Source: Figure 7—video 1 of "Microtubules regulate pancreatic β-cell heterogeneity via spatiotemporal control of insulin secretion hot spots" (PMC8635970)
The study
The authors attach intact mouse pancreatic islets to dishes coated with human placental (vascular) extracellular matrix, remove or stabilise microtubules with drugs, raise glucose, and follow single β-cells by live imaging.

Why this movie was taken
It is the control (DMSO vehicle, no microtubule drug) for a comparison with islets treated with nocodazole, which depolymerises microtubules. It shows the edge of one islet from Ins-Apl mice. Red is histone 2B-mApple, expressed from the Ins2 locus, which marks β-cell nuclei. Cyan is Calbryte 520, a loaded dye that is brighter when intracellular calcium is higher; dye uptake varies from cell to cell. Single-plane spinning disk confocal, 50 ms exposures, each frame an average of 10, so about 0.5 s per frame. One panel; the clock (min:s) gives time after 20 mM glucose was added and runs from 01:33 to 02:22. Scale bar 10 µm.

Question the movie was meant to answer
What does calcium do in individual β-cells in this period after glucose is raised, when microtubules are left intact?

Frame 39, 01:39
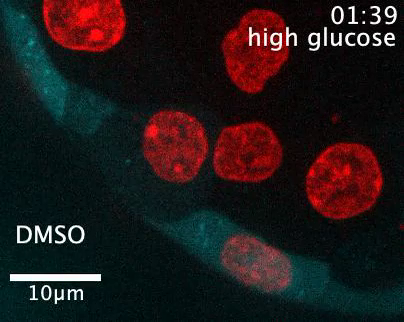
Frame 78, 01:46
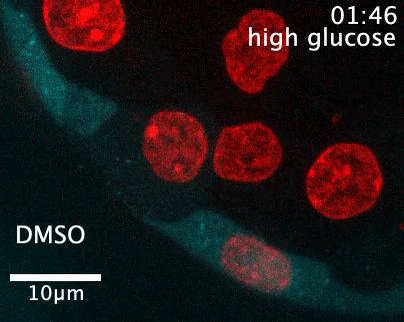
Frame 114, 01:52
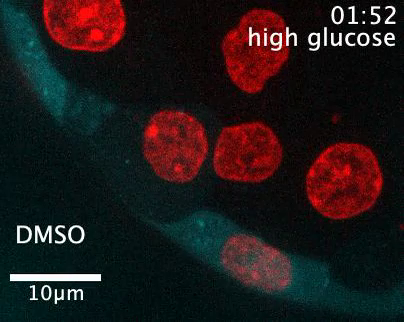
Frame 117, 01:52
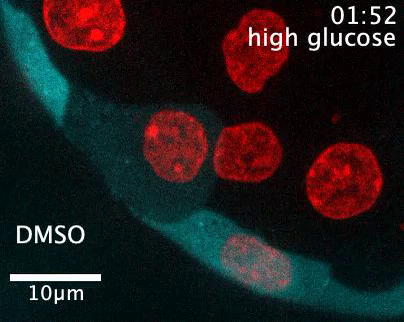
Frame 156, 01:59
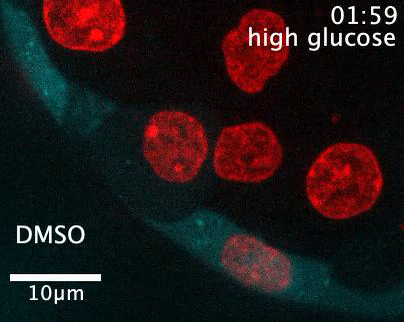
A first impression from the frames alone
A cell with its own roughly nine-second calcium rhythm starts before the β-cell group and is skipped by the group's first pulse. The frames show whole-cell transients in this cell near 01:36, 01:45 and 01:54–01:55 while both neighbours stay flat. The group's first shared pulse at 01:52 then appears on either side of it without filling it. Three onsets about nine seconds apart suggest an intrinsic oscillator with a slower period than the group, although three events are few. Established work shows that α- and δ-cells can fire independently of β-cells. A weakly coupled β-cell whose nucleus lies out of plane would look the same. The contrast between private and shared firing in touching cells, within one minute, is unusually clear.

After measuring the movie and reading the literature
One islet-edge cell fires alone, then joins in
In one movie, a small unlabelled cell profile at the edge of a mouse islet gave three calcium pulses of its own, sat out its neighbours' first shared pulse, and then fired around each later one, as known loosely coupled islet cells would.

First, what is missing: cell type, coupling and pre-glucose activity are untested and cannot be tested in this file, and everything below is one profile in one movie.

A small wedge at the islet edge, squeezed between two dye-loaded cells, does fire on its own. It gives three calcium rises, at 1:36.4, 1:45.7 and 1:54.5, each 12-15 times its quiet noise, while loaded neighbours stay near baseline. Each fills the same sharp outline. At the group's first, weak pulse (1:52.2) the wedge shows nothing, although a touching cell rises by 53 counts. The observation is confirmed.

The interpretation is half right, because the first reader stopped where the story changes. At 9 of 9 later completed group maxima the wedge is raised too, and its correlation with the middle β-cell goes from about zero to 0.81. Light spill is unlikely to account for most of this: the skipped pulse caps it at about 3.5%. But under a harsh 10% correction the correlation drops to 0.47 and one of the nine pulses (f221) disappears. The following is also imperfect: the wedge recovers incompletely, is half a second late once, is only partly filled at the truncated last pulse, and rises when the group is quiet at f164, f212 and f248. So it becomes active early and is then partly captured. The nine-second period rests on two intervals, with unequal event shapes and an extra bump; I would not call it a rhythm.

Weak coupling is my inference, at about 70%; a shared paracrine or metabolic drive could also align the cells. A δ-cell fits: these lie in the mantle, can fire before β-cells, and have gap junctions of about a tenth the β-β conductance. A β-cell with its nucleus out of plane also fits: first-responder β-cells have lower coupling and higher excitability. The missing red nucleus is weak evidence in a 23 µm² section.

The nocodazole movie shows no such cell but has no comparable profile, so repeatability is untested. The source paper does not describe the event: analysis required red nuclei, Figure 7B's crop essentially leaves the wedge out, and the plotted control traces start together.

The kind is known. The nearest paper I opened reports cells oscillating before stimulation, assigned to δ-cells, and β-cells activating with long lags before synchronising. Work I could not open reportedly divides δ-cells into independent and β-synchronised ones. What is left is the pulse-by-pulse view of one cell's transition. It deserves a longer recording with a δ-cell label, a z-stack and a gap-junction blocker.

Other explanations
1. Lasting intrinsic nine-second oscillator (first reader), about 15%. For: two nearly equal intervals. Against: 3 events only, unequal shapes, an extra bump; after 1:55.6 the cell follows the group at about 2.5-4 s. An intrinsic oscillator that is later captured is not excluded; no periodicity test is possible on three events.
2. Lobe of a touching imaged cell: under 5%; touching loaded cells were silent and event edges are sharp. A lobe of a separate out-of-plane cell, including a labelled β-cell, is not excluded.
3. Late co-firing is mainly light spill: about 15%. For: neighbours brighten strongly, 21% of a left-cell box is saturated at the end, correlation falls to 0.47 and f221 vanishes at 10% correction. Against: no spill at f119; 8 of 9 pulses survive 10%; at f281 neighbours are bright and the wedge lags to f284.
4. Focus, drift, bleaching, compression, splicing: under 2% for the private events; neighbours are steady and image-to-image change is ordinary.
5. Store-release (IP3-type) events: about 20%, compatible with any identity; the slower rise (about 1.5 s) fits, but nothing here tests it.

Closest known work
Nearest opened: PMC3554663 (Stožer 2013, passages read), mouse slices. Some cells already oscillate in 6 mM glucose and speed up in 12 mM (type 4, 30 cells, 17%, assigned to δ-cells; non-β types mainly peripheral). β-cells activate with long lags (median 41 s after the first cell) without efficient spread, then synchronise. Same: private activity beside quiet neighbours, later synchrony. Differs: 0.5 Hz sampling in the passage read. Left as new: only the pulse-by-pulse view of one touching profile.
PMC9506623 (passages read): first-responder β-cells, lower coupling and higher excitability; defined on response time.
PMC5767697 (passages read) and PMC11599053 (passages read): δ- and β-cells electrically coupled, about 23 pS, about 10% of β-β.
PMC13423930 (passages read): cites Pourhosseinzadeh 2025 for about half of δ-cells having few or no Cx36 junctions and depolarising independently below the β-cell threshold, others synchronising with β-cells. Very close; that primary paper (PMC12478151) could not be opened.
PMC6697679 (passages read): glucose synchronises δ-cell spiking in vivo (δ-δ).
PMC2269319 (Nadal 1999): could not be opened; title only.

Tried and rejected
Splicing or dropped frames: only threefold repetition. Background flicker: subtracting a dark islet area leaves the events. Spill: bounded by the skipped pulse and by 3.5% and 10% corrections; at 10% one of nine pulses disappears. Hidden nucleus: no red excess, weak evidence. Another private firer: the patch detector, which finds the wedge, peaks there in the main movie and finds nothing in video 2. A script failed part-way and was rerun corrected. Lags are limited by 0.49 s sampling. A search on IP3-type early events gave nothing relevant. Not testable here: periodicity, cell type, coupling, pre-glucose activity. All 40 calls are used, so no further test could be added at the final check.

